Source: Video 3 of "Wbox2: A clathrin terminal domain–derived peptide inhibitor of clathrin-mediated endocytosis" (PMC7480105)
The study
The authors express a fragment of the clathrin heavy chain (the N-terminal domain plus distal leg, called TDD) in cultured human ARPE-19 (ARPE) cells, and also apply short peptides based on it, and test what these do to endocytosis and to clathrin-coated pits.

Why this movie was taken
It is the control for a pair of movies with and without TDD. ARPE cells stably express the α subunit of the AP2 adaptor complex tagged with eGFP (α-eGFP-AP2); AP2 is a main component of clathrin-coated pits. The cells were infected with the TDD and tTA adenoviruses but kept in 100 ng/ml tetracycline, which suppresses TDD expression. Live TIRF microscopy, single channel shown in grey, 60x objective, penetration depth about 80 nm, so only signal at or near the plasma membrane against the coverslip is seen. One frame per second for 7.5 min; playback is 50 times faster. No scale bar or clock in the frames shown.

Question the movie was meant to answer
How do AP2-labelled structures at the plasma membrane behave over time when TDD expression is suppressed?

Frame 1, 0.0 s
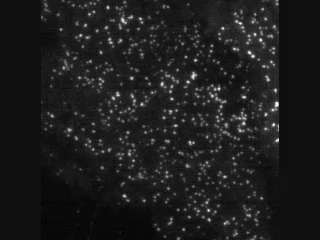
The ventral plasma membrane of these ARPE cells is studded with hundreds of separate AP2 assemblies, as expected of cells running clathrin-mediated endocytosis at many sites at once. AP2 normally binds PI(4,5)P2 and cargo tails on the inner leaflet and recruits clathrin through its hinge and appendage regions. The growing coat then bends the membrane into a pit, dynamin cuts the neck, and the vesicle uncoats, typically within about a minute. Because TIRF lights only the membrane against the glass, α-eGFP-AP2 should appear as a pit assembles and vanish when it departs or falls apart.

Here tetracycline keeps TDD suppressed, so the coming minutes should give the baseline turnover against which the clathrin fragment is judged. Most assemblies are now small, diffraction-limited spots of graded brightness, probably pits carrying different amounts of AP2 and so of mixed age. A few larger, irregular patches could be crowded pits or flat clathrin plaques. Pits also line up in short rows and leave some areas nearly bare, perhaps reflecting the cortex or adhesions, or membrane lifted out of the evanescent field. A single frame shows abundance but not turnover, so whether these pits are productive or stalled is still open.

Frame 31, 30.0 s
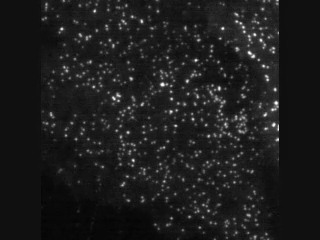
The pits are turning over: within 30 s many AP2 assemblies have gone and others have formed elsewhere, while the overall density looks about the same. Initiation therefore roughly balances loss, which argues against a wholesale stall. Assemblies mostly brighten or fade in place rather than travel, as expected if AP2 is recruited to a fixed coat and then released or carried inward with it.

Individual sites are out of step. One large, bright patch near the middle of the cell lost more than half of its signal over about 20 s and left a few ordinary spots, while a neighbouring assembly gained AP2 over the same period and then stayed bright. That patch was probably several crowded pits finishing close together rather than a stable plaque. Several bright assemblies along the edge of the adjacent region persist throughout, so lifetimes are mixed; these may be slower pits, plaques or sites that are quickly reused. AP2 loss alone cannot separate vesicle scission from abortive disassembly.

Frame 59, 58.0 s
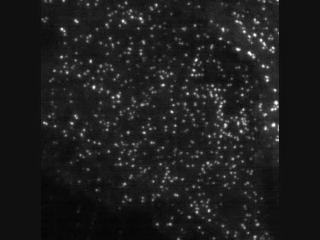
AP2 assemblies keep turning over at a roughly steady overall density, and individual sites now show different ways of losing AP2. The bright assembly near the cell centre, which had gained AP2 earlier, holds until about 39 s and then loses about 40% of its signal by 58 s, yet it remains one of the brighter interior spots. This could be one or more unresolved pits finishing on top of a longer-lived coat, or partial remodelling of a plaque; the site itself has not cleared. To its right, another bright assembly instead fades to an ordinary spot between about 40 and 48 s. That speed would suit scission followed by uncoating, although collapse of the coat remains possible.

Close to that second site, a small group of assemblies brightens from about 44 s, probably as new or growing coats recruit AP2. Such local gains argue against photobleaching as the main cause of the losses. The bright assemblies along the adjacent region's edge still persist, strengthening the case for a slower or repeatedly reused population there.

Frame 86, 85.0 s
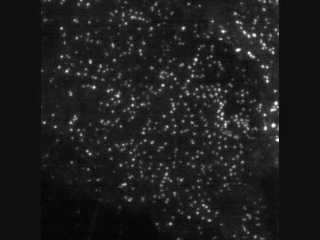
Pit turnover continues, and the AP2 assemblies keep favouring particular tracts of membrane even as individual sites change. In the cell's interior, pits along a loose diagonal row make it more continuous around 67-76 s, then several fade and the row is thinner and patchier by 85 s. A patch within that row loses its compact bright signal and becomes diffuse from 67 s, perhaps as one pit finishes while weaker neighbours assemble.

The clearings beside these rows stay nearly bare, so pit placement is patterned on a longer timescale than most pits live. Cortical actin, adhesions or local lipid and cargo supply could do this; membrane lifted from the glass could also explain the empty zones. Two slower changes appear at the cell's borders. The thin, dim margin at the lower left gains AP2 spots as its diffuse signal rises slightly, so more coats start there or the membrane settles closer to the glass. The adjacent region's brighter footprint also lengthens along the main cell's flank, probably a neighbouring cell spreading.

The brightest assemblies along the adjacent region's edge have now lasted the full 85 s, longer than a typical productive pit, favouring plaques, slow pits or repeatedly used sites.

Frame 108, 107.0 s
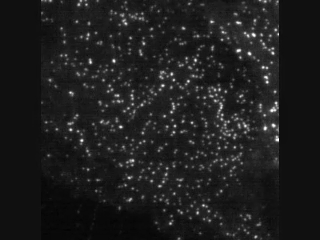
The cell is still starting and finishing pits side by side, and this interval shows the growth phase most clearly. In the interior, two assemblies that were faint at 85 s gain AP2 steadily and are among the brightest there by 107 s. Another forms from about 89 s beside an older spot and brightens in place. A rise over 15-20 s fits progressive AP2 and clathrin recruitment as a coat enlarges, although AP2 alone does not report curvature. Meanwhile, a bright neighbour fades within about 10 s, through vesicle departure or coat disassembly.

The thinned diagonal row is again nearly continuous by 107 s as spots appear along it. Refilling of the same tract strengthens the case for locally favoured initiation, perhaps set by the cortex, adhesions or lipid supply.

Along the adjacent region's edge, several bright assemblies persist, but one has largely dispersed and another has dimmed. That population is therefore not uniformly fixed, so slow or reused sites probably coexist with any plaques.

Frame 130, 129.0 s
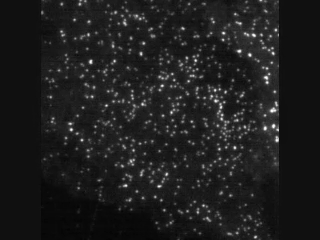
The AP2-rich tracts persist while the pits within them come and go independently. The diagonal row, nearly continuous until about 111 s, breaks up from 114 s as spots in its middle fade. Within the same row, one assembly gains AP2 from about 118 s and is still bright at 129 s. Refilling and thinning are therefore not a synchronised wave. More probably, the tract favours initiation and each coat then follows its own course.

Coats also end at different rates. A bright interior pit below the row, which had loaded AP2 over the previous 25 s, stays bright to about 113 s and then falls to background by about 119 s. Other bright spots only dim by a third to a half over 10-15 s. The quick, complete loss at the end of a growth phase would suit scission and uncoating, but neither is resolved without a dynamin or cargo marker.

Several bright assemblies along the adjacent region's edge remain after 129 s, and so does one bright interior site. Long-lived or reused sites are thus not confined to that edge, even in this control.

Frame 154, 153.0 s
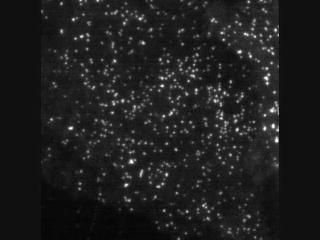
Pits keep turning over at similar density, and some of the longer-lived sites now also come to an end. A large, bright interior assembly holds its AP2 until about 141 s, then declines over the next 10 s to a faint remnant by 153 s. This weakens the idea of a permanent plaque there; a large, slow coat, or several unresolved pits finishing in turn, would fit.

Elsewhere crowded sites gain AP2. In the lower interior, a cluster of modest spots consolidates into a compact bright patch from about 141 s, and a neighbouring pair becomes one elongated signal. The coats have probably grown within less than the optical resolution of each other, though fusion of coats cannot be excluded.

Beside a bright interior site that lasts throughout, a short line of new spots appears by 141 s and remains, again suggesting locally favoured initiation. Several of the bright assemblies at the adjacent region's edge still persist.

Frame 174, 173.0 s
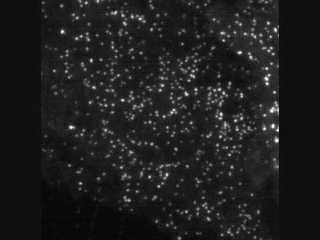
The cell clears its crowded coats about as readily as its single pits. In the lower interior, the compact AP2 patch that consolidated around 141 s stays bright until about 163 s, weakens at 166 s, leaves a loose ring of faint spots by 170 s and has largely gone by 173 s. The elongated signal beside it holds to 160 s, then fades over the next 3-6 s. Both therefore look like clusters of short-lived pits rather than stable plaques. The patch's break-up into weak spots fits several coats ending at slightly different times, although disassembly of one large coat is possible.

At the interior's left, a long-lived bright site loses about 40% of its AP2 by 162 s and regains it by 173 s without ever clearing. Overlapping pits at a reused site would do this, but so would a plaque, since plaques fluctuate strongly in other cells (PMC5511353). Just above the lower cluster, pits fill in a short row by 170-173 s, so initiation still follows local tracts. Several of the adjacent region's bright edge assemblies persist.

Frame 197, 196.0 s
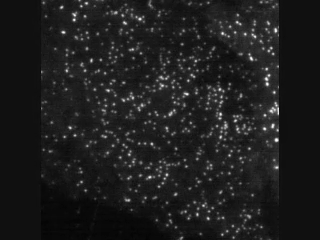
The cell keeps relocating its AP2 assemblies within the same favoured tracts. In the central cluster, several spots gain AP2 from about 184 s and form a dense, bright group by 196 s, while the crowded patch just up and to its right thins. Each group probably reflects local initiation and maturation, although opposite changes of this kind could also arise if groups share a limited AP2 pool. The short row that had filled by 173 s dims from about 184 s, losing roughly a quarter of its signal, but weak spots still occupy it at 196 s. Other rows keep a bright spot throughout, so pits in one tract do not share a lifetime.

The bright site at the interior's left, which had regained AP2, declines again after about 184 s, so its coat is still being remodelled or replaced rather than static. One bright assembly at the adjacent region's edge has also faded, while several others there remain, so this slow population is also gradually turning over.

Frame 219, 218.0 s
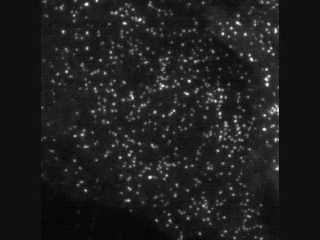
AP2 assemblies keep turning over without any visible drop in density, and neighbouring sites continue on independent courses. In the interior, just right of the central cluster, one pit gains AP2 from about 207 s and is among the brightest there by 218 s, while spots beside it fade. That fits a single coat growing under local control rather than a change across the cell.

The bright lower-interior site is an elongated signal at 196 s but a compact, brighter spot from about 207 s. One coat has probably kept growing as an unresolved neighbour was lost, though two could have merged. The thick signal in the short diagonal row thins into separate weaker spots, again suggesting crowded pits rather than one plaque. A nearby bright interior site lasts throughout.

At the adjacent region's edge, one of the brightest assemblies loses about a third of its AP2 around 205-210 s and then holds steady, while others barely change. A partial loss like this fits one of several unresolved pits leaving, or remodelling of a plaque.

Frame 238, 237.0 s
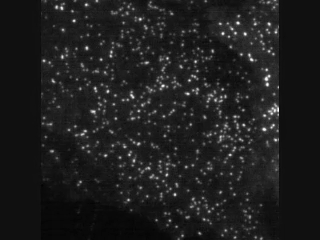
The cell's coats keep ending on independent schedules, and one of the brightest now goes quickly. The compact lower-interior assembly that had grown brighter since 207 s holds its AP2 until about 228-230 s, then falls to half by 234-235 s, leaving weak spots. A loss over about 5-7 s after a sustained bright phase suits a mature coat leaving by scission and uncoating, which takes some 6-10 s for clathrin in other cells (PMC2731173), though sudden coat collapse would look similar. The pit that had brightened just right of the central cluster also dims.

In the left interior, a modest site that has been gaining AP2 since before 218 s keeps brightening and becomes elongated from about 228 s, probably closely spaced growing coats. Other spots appear and strengthen farther left, while a short row of pits nearby weakens over the same period. Pits near the lower-left cell margin also become sparser, through fewer initiations or a slight lift of membrane off the glass.

Several of the bright edge assemblies in the adjacent region persist, so fast and slow sites still coexist.

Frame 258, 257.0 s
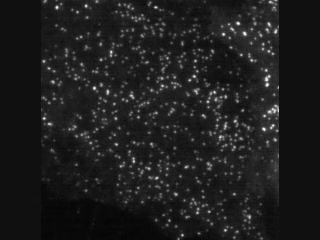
The cell is clearing crowded coats while nearby sites load AP2, so the baseline turnover holds past four minutes. The elongated left-interior signal stays bright to about 240 s, weakens by 244 s and breaks into faint spots by 247-250 s. It was prominent for only about 35 s in all, which with its break-up favours a few closely spaced pits over a plaque, although short-lived, abortive coats would also fit. Above it, a bright isolated assembly fades more gradually, over roughly 15 s.

Just to the right, two sites stay occupied throughout. One gains AP2 by 254-257 s, while its neighbour becomes elongated from about 254 s, probably because another coat is starting beside it. A nearby bright pair holds until 250 s and then dims, so sites within one small area are still out of step.

In the adjacent region, one bright edge assembly weakens while several others persist. That region's brighter footprint is meanwhile still lengthening along the main cell's flank, filling a previously dim gap, probably as the neighbouring cell spreads over the glass.

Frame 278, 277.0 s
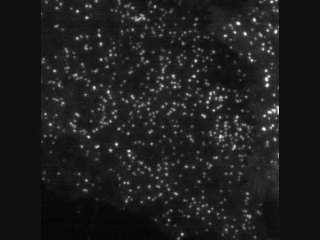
The cell keeps replacing its pits along the same tracts, and in the left interior the new coats now partly outline a bare patch of membrane. Spots on both sides of this clearing strengthen from about 264 s and form a broken arc by 277 s, while its centre stays nearly empty. Something local, such as cortical actin, an adhesion or membrane lifted off the glass, probably excludes coats there and leaves them to assemble around it.

Below the clearing, several weak or newly formed sites gain AP2 from about 264-267 s beside a bright site that lasts throughout. The bright elongated pit nearby weakens by 264 s and is gone shortly after, so growth and loss still run side by side.

The bright site that had become elongated around 254 s separates into weaker spots by 267 s and leaves one compact assembly by 277 s, supporting closely spaced coats with different lifetimes. Most bright edge assemblies in the adjacent region persist.

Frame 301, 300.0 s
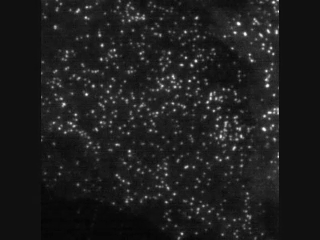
The cell is now starting pits along a boundary in the membrane while finishing several mature ones just beyond it. Below the bare clearing, where the footprint's background dims toward the lower-left margin, scattered spots become a nearly continuous row between about 288 and 300 s. The row follows the dimmer zone, so a change in adhesion, cortical actin or membrane height probably sets where coats start or can be seen.

At the row's far end, a bright neighbouring pair of pits persists to 292 s, then dims and leaves one compact spot by 300 s. One of two bright assemblies beside it loses more than half of its AP2 over the same seconds, while the other hardly changes, so these coats are separate and not on a shared schedule.

Above the clearing, one faint pit gains AP2 by 285-288 s and stays bright, while its brighter neighbour dims. Several edge assemblies in the adjacent region have lasted five minutes, keeping plaques or repeated reuse as the likeliest explanations, but that region's upper tip is now dimming as if its membrane were retracting or lifting there.

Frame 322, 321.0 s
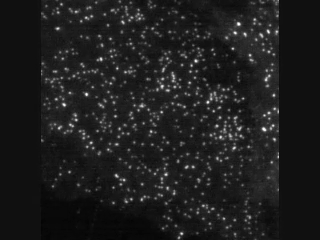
The cell is building and clearing pits side by side, and neighbouring sites show how little their coats are coordinated. In the left interior, one pit gains AP2 to a peak around 307-310 s, weakens by 314 s and is gone by 321 s. Lower down, another stays bright to about 313 s, then loses more than half of its AP2 by 319 s, a speed that suits scission and uncoating or coat collapse. In the upper left interior, one bright site dims while the site just below it brightens by 310 s and holds.

New coats still follow tracts. Spots extend an existing short row toward the left from about 310 s, and it remains in place at 321 s. The row below the bare clearing, nearly continuous at 300 s, opens gaps by 310 s, so the favoured boundary outlasts its pits.

One bright interior site lasts throughout, but among the adjacent region's edge assemblies one dims markedly while others persist, again indicating mixed lifetimes.

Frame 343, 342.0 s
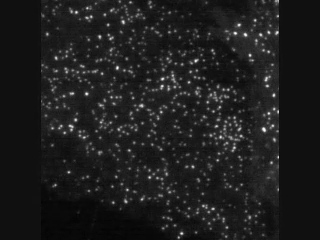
The cell keeps finishing and replacing pits one by one, with no sign of slowing after more than five and a half minutes. In the left interior, one bright assembly holds its AP2 to 328 s and loses most of it by 332 s, while another stays bright to 332 s and fades over the next 6 s or so. Beside the first, a modest site gains AP2 from 328 s and stays bright from 332 s onward, as expected of a growing coat.

The tracts again outlast many of their coats. The row along the dim boundary loses the spots at its far end by about 335 s but stays occupied nearer the clearing. The horizontal row remains recognisable, and below it a loose ring of modest spots fills in from about 335 s, probably separate coats starting around a small unfavoured patch.

One bright interior site lasts throughout. At the adjacent region's edge, one bright assembly dims while several persist, so the slow population is still mixed.

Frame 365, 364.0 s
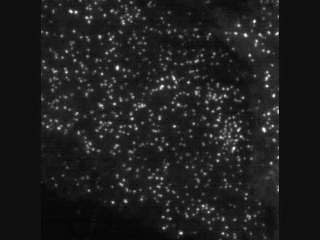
The cell keeps losing and starting pits out of step, and one site in the left interior loses AP2 quickly. A bright, isolated assembly above the clearing, in place since before 300 s, holds its AP2 to about 355 s, falls to half by 360 s and leaves a weaker spot that is still there at 364 s. A drop over about 5 s suits a vesicle leaving and uncoating, and the remnant would then be a second coat beside it or AP2 left at the site; partial coat disassembly remains possible. A close pair to its left instead fades over roughly 10 s.

The horizontal row, almost continuous to about 349 s, thins and is broken into scattered spots by 364 s. Even favoured tracts therefore empty when their pits end before replacements form. Along the dim boundary, meanwhile, bright spots near the clearing weaken by about 353 s while others fill in farther along it, so occupancy shifts within that tract.

The long-lasting bright interior site stays bright and looks slightly elongated from 353 s, perhaps because a second coat is forming against it. In the adjacent region one edge assembly dims, another brightens and several persist.

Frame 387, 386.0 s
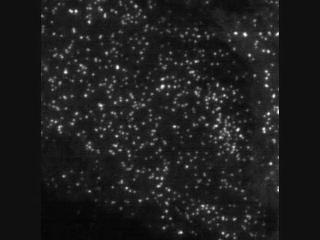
The cell still builds and clears coats locally after more than six minutes, and crowded groups resolve into separate pits. In the interior, a compact row of AP2 spots loosens by about 371-375 s and leaves weak, scattered spots by 386 s, as expected if several unsynchronised coats are ending. Just left of that row, a bright irregular site strengthens to about 375 s, then eases back but stays occupied, probably as a second coat grows and declines against a longer-lived one.

Along the dim boundary, two sites gain AP2 to a peak around 375-379 s and weaken by 386 s, so this tract is still starting short-lived pits. Farther left in the interior, a close pair gives way to one compact bright assembly by 386 s; either one coat outgrew its neighbour or the two became unresolved.

The most persistent interior site stays bright. In the adjacent region, an elongated assembly separates into two weaker spots and two others fade, while several hold. At least one long-lived edge signal there may therefore be neighbouring coats rather than a single plaque.

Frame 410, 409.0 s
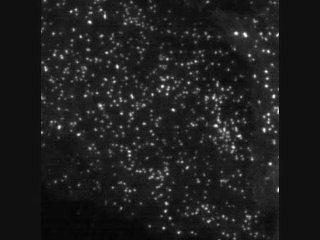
The cell still pairs coat growth with coat loss at close to seven minutes, with no obvious fall in pit density. In the left interior, an isolated bright assembly loses most of its AP2 between 386 and about 394 s. Farther down, an elongated bright group resolves into one compact bright spot by about 405 s, as if one coat grew while close neighbours ended. A site beside this group gains AP2 by 394-398 s and stays bright.

Along the dim boundary, one crowded cluster weakens into scattered spots, while farther along two stacked pits brighten from about 398 s and hold. Below them, spots form a more continuous curved row. Occupancy therefore shifts within this favoured tract again, probably through local initiation rather than movement of coats.

Near the centre, a long-bright pit disappears after 398 s as another a short distance above it loads AP2. The most persistent interior site and several edge assemblies of the adjacent region remain, so slow or reused sites still coexist with fast pits.

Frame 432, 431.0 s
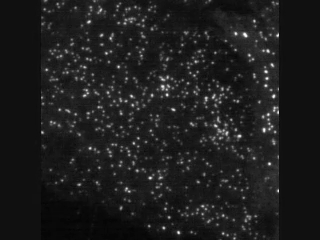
The cell is retiring several of the brightest coats in its left interior together while the central cluster loads AP2, so brightness is shifting locally with no obvious fall in density. A bright site near the left flank and one just below it lose most of their AP2 by about 416 s. The elongated patch to their upper right holds until then, weakens by 420 s and is faint by 431 s. That stepwise decline would suit a few unresolved pits ending in turn.

Above that patch, a small group of spots strengthens from about 420 s, and the central cluster becomes denser and brighter by 431 s. These gains argue against bleaching or loss of focus as the main cause of the losses.

Along the dim boundary, the two stacked pits dim after 416 s and the curved row below them loosens, so that tract is emptying again as its pits end. The most persistent interior site and most edge assemblies in the adjacent region remain, although one of the bright pair there has weakened.

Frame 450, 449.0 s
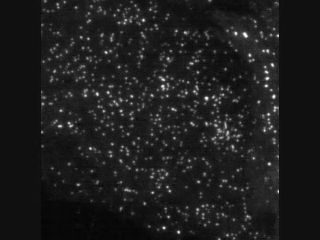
The control cell is still starting and finishing pits at the end of the 7.5 min, at a density that looks roughly unchanged. Near the left flank, two neighbouring sites gain AP2 from about 440-443 s and are bright by 449 s. In the right interior, one already bright pit keeps gaining AP2 through the interval, as expected of a growing coat. Meanwhile, an isolated assembly left of the central cluster dims by about a quarter over 443-449 s, and one beside the crowded right-hand patch loses almost half of its AP2 after about 443 s. The central cluster thins but stays occupied.

At the adjacent region's edge, one elongated bright assembly loses about a third of its AP2 in the last seconds while most others last to the end, so even this slow population changes member by member. The footprint of that region now reaches far down the main cell's flank, while its upper tip has dimmed and holds few spots.

Overall, with TDD suppressed, most AP2 assemblies turn over asynchronously within lasting tracts, alongside a longer-lived minority. This shows active coat turnover, but without a scission or cargo marker it does not show how many pits were productive, and TDD's effect needs the paired movie.

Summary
AP2 binds PI(4,5)P2 and cargo tails at the plasma membrane and helps recruit clathrin. In known systems the coat then curves into a pit, dynamin cuts the neck and the vesicle uncoats. In this control, AP2 spots formed, brightened and disappeared largely in place, out of step with one another, throughout 7.5 min. Among the brighter tracked spots, AP2 typically rose over about 25 s and fell over about 17 s, with the fastest tenth falling within 6 s (about 228-235, 313-319 and 355-360 s show quick losses). Crowded patches often broke into weaker spots before clearing (163-173, 244-247 s), suggesting several unresolved pits. The main cell's pit number stayed within about 10% of its mean, so initiation approximately balanced loss. Coats kept returning to favoured tracts, including the crowded right-hand interior, while nearby membrane stayed sparse. A brighter, longer-lived minority persisted for minutes, especially along the adjacent region's edge but also at a few interior sites. Meanwhile that region's footprint crept steadily along the main cell's flank and dimmed at its upper tip, probably a neighbouring cell changing shape.

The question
With TDD suppressed, most AP2 assemblies are dynamic: they appear, grow and vanish asynchronously, and others replace them. Tracked spots lasted a median of roughly 35-40 s, with a tail beyond 2 min, and the similarity of the AP2 pattern fell by about half in 60 s. The change of sites is visible by 30 s; 85-107 s shows growth, 107-120 s a complete cycle ending abruptly, and 163-173 s clearance of crowded pits. Frames at 0, 129, 237, 342 and 449 s show that the main cell remains well populated.

It answers only partly what the turnover means. The lifetimes come from simple tracking of crowded spots, which can split or join neighbours, and AP2 loss cannot separate scission from abortive disassembly. TDD's effect requires the paired movie.

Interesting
1. Favoured tracts outlast most of their pits. Where new spots start in the first 100 s resembles where they start after 330 s more than chance allows, though the match is modest. Cortical actin, adhesions or lipid supply may bias initiation. I am fairly sure of the pattern, not the cause. Test: map initiation with actin, paxillin and PI(4,5)P2 markers; a membrane dye would check for lift-off.

2. Some bright sites outlast ordinary pits. In the adjacent region the AP2 pattern keeps a correlation of 0.75 after 60 s, against 0.46 in the main cell. In the interior, one site near the centre never clears in 7.5 min, while another fades nearly to background around 156 s and refills over the next minute, which favours reuse there. Plaques lasting minutes and repeatedly used hot spots are both known at the adherent surface of other cells (PMC2731173). Persistent occupancy is well supported; continuous identity is uncertain. Test: super-resolution imaging with dynamin, or correlative electron microscopy.

3. The adjacent region changes shape: its lower front advances along the main cell's flank by about a quarter of the field height over the movie, and new AP2 spots appear in the covered strip. Its upper tip dims from about 240 s and its spots there fall by nearly half over the movie. Spreading below with retraction or lifting above would explain both, so the sparser tip need not mean reduced initiation. The movement is clear; that it is a separate cell is probable. Test: a membrane marker, with spots counted per area of attached membrane.

